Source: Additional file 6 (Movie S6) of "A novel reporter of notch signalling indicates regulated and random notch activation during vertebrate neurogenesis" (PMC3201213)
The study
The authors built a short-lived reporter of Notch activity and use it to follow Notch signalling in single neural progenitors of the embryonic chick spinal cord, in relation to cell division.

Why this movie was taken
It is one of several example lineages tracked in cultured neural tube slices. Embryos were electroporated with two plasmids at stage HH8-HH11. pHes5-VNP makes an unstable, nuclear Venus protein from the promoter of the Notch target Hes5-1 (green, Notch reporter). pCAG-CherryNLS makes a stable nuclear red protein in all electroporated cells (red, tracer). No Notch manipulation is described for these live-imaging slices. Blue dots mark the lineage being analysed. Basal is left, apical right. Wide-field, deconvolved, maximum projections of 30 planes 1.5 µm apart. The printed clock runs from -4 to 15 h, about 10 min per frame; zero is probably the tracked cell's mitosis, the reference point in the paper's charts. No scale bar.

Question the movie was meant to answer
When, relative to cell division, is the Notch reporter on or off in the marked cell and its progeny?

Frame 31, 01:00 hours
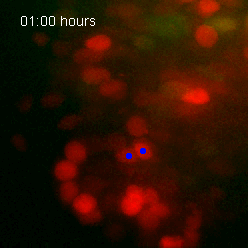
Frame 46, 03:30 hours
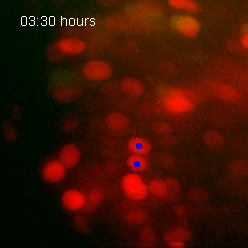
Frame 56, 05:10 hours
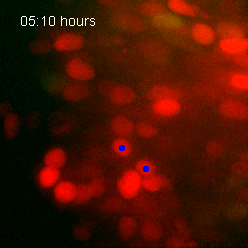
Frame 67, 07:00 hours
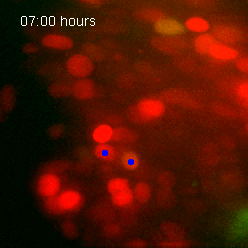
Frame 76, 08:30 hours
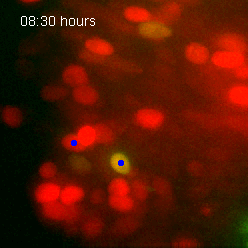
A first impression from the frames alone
Reporter-negative mother yields a Notch-on/Notch-off sister pair that does not divide again, resembling a terminal pair division. Seen: the mother shows no clear Venus before mitosis. One daughter switches on at about 06:40 and holds Venus to 15:00, while the other never shows it. Both nuclei end on the basal side, and neither divides within 15 h. Known: in V2 interneuron development one progenitor can give a Notch-on V2b and a Notch-off V2a sister, and in zebrafish such pair-producing progenitors can divide away from the apical surface. Inference: the positive daughter may be taking a Notch-dependent neuronal identity rather than staying a progenitor, so 'Venus on = progenitor' may not hold here. An ordinary progenitor/neuron asymmetric division, or unequal plasmid inheritance, fits the frames equally well.

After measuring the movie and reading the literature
One sister cell switches Notch on, other doesn't
In the one lineage marked in this movie, a chick spinal-cord progenitor with no visible Notch signal divides, and about six and a half hours later only one of its two daughters lights up for Notch while the other moves to the outer edge and stays dark, which is what the source paper already shows and plots.

What cannot be tested comes first: this movie has no fate markers, no identifiable neural-tube domain and no filming beyond one cell cycle, so the fates of the two sisters are inference.

What is seen, in 1 lineage. A marked neural progenitor shows no detectable Notch reporter before division. Its nuclear red disperses at about -00:40, and two daughters are present at 00:10. A weak green excess around division comes from a separate dim nucleus crossing over her in frames 24-25. About 6.5 h after division one daughter starts to make Venus. Ring brightness climbs from 15 to about 200 by 10:00 and stays high to 15:00, while its sister never rises above its surroundings. The on/off sister pair is real.

Two parts of the first reading change. First, only 1 of 2 sisters ends basally. The Notch-off daughter reaches roughly 12 pixels from the basal edge, while the Notch-on daughter ends near 70 pixels, about where it began. It was not still in between: it reached about 115 pixels at frame 62, and the edge estimate is rough. Second, lack of further division carries little weight: the film ends at 15 h and the authors quote a 16 h average cycle. The blurred interval at 10:10-12:20 is best read as a focus shift.

The best reading is an ordinary asymmetric division: the dark sister leaves as a prospective neuron and the bright one stays in the epithelium, probably as a progenitor. The reporter's validation helps, since 99% of Venus-positive cells lacked HuC/D. Against certainty, Notch can stay active in prospective neurons, so Venus alone does not prove a progenitor; that caution is sound but already published. Unequal plasmid inheritance also remains open, and late tracer is lower in the dark sister. The V2a/V2b pair is established in zebrafish, but neither domain, apical contact nor identity is visible here.

The source paper shows this very lineage in Figure 6B and Additional file 5 and plots it in Figure 6B'. It reports one-sister activation in 10 of 11 post-mitotic lineages and suggests a progenitor-neuron division. The bright sister was the more basally born nucleus here, and the more basal one switched on first in the two-sister movie. That is 2 of 2 lineages, the order here reverses before onset, and the bias matches a rule in a later review, so I make no claim from it. The finding is in the source paper; the V2 reading is not supported.

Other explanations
1) Both daughters will become neurons, with Notch only transiently on in one, about 10%.
For: in a Hes5-VNP transgenic chick, Notch stays active in prospective neurons before HuC/D.
Against: a strong de novo rise held for more than 8 h looks less like residual activity.

2) Unequal or lost reporter plasmid in the dark daughter, about 10%.
For: the paper says plasmid loss is not infrequent; late tracer is lower in the dark daughter (about 110 against 160), though depth and crowding could do this.
Against: similar tracer earlier (189 and 193 at frame 45). CherryNLS is stable, so this does not settle it.

3) Terminal pair with different neuronal identities (V2a/V2b-like), about 5%.
For: in zebrafish, p2 progenitors make Notch-off V2a and Notch-on V2b sisters, and Vsx1 non-apical progenitors do this away from the apical surface.
Against: the positive daughter does not go basal; VNP+ cells are almost all HuC/D-negative; plasmids went in at HH8-HH11, early for V2 neurons (general knowledge; stage at imaging not given). Dorsoventral position and lumen are not identifiable, so neither a V2 origin nor a non-apical mitosis can be shown.

4) Tracking or focus artefact, under 5%.
For: bright overlapping nucleus, blurred frames.
Against: no ambiguous link flagged; the authors' own stills and chart agree, though these are not an independent track.

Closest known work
NEAREST, opened: PMC3201213 (source). Same cell, same result, plotted. What is left as new: nothing of substance; only the birth position and mid-wall end of the positive nucleus in 1 lineage.
PMC7345741 (review, opened): in chick and zebrafish asymmetric divisions the basal-attached daughter becomes the progenitor and activates Notch. It cites Das and Storey 2012, EMBO Rep, 'Mitotic spindle orientation can direct cell fate and bias Notch activity in chick neural tube', as the chick source. I could not find that paper in three searches, so I did not open it. Same: apico-basal bias of sister Notch activity; differs: attachment rather than nuclear position.
PMC5945229 (opened): Hes5-VNP transgenic chick; Notch persists in HuC/D-negative prospective neurons, so Venus does not strictly mean progenitor. Differs: populations with birth-dating rather than this sister lineage.
PMC9799969 (opened): zebrafish V2a Notch-off and V2b Notch-on sisters. Differs: identified neurons, another species.
PMC5356445 (opened): zebrafish spinal non-apical progenitors lose apical contact, express HuC and make two neurons. Differs: apical contact is not visible here.
PMC12852696 (opened): chick sister-pair PP/PN/NN scoring; no live Notch reporter seen in the passages read.

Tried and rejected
Faint Venus in the mother at mitosis (+8 at frame 25): rejected, a separate green nucleus passes over her. A hidden second mitosis of the positive daughter in frames 86-99: rejected, one nucleus returns with its integrated Venus recovered. Both daughters ending basal: rejected for the positive one. Non-apical mitosis: not decidable, since the lumen is not identifiable; in S4 the marked nucleus clearly shifts toward the apical side before dividing. A general rule that the basal-born sister switches on first: seen in 2 of 2 lineages with onset after mitosis, too few to claim, and in S6 the order reverses hours before onset.

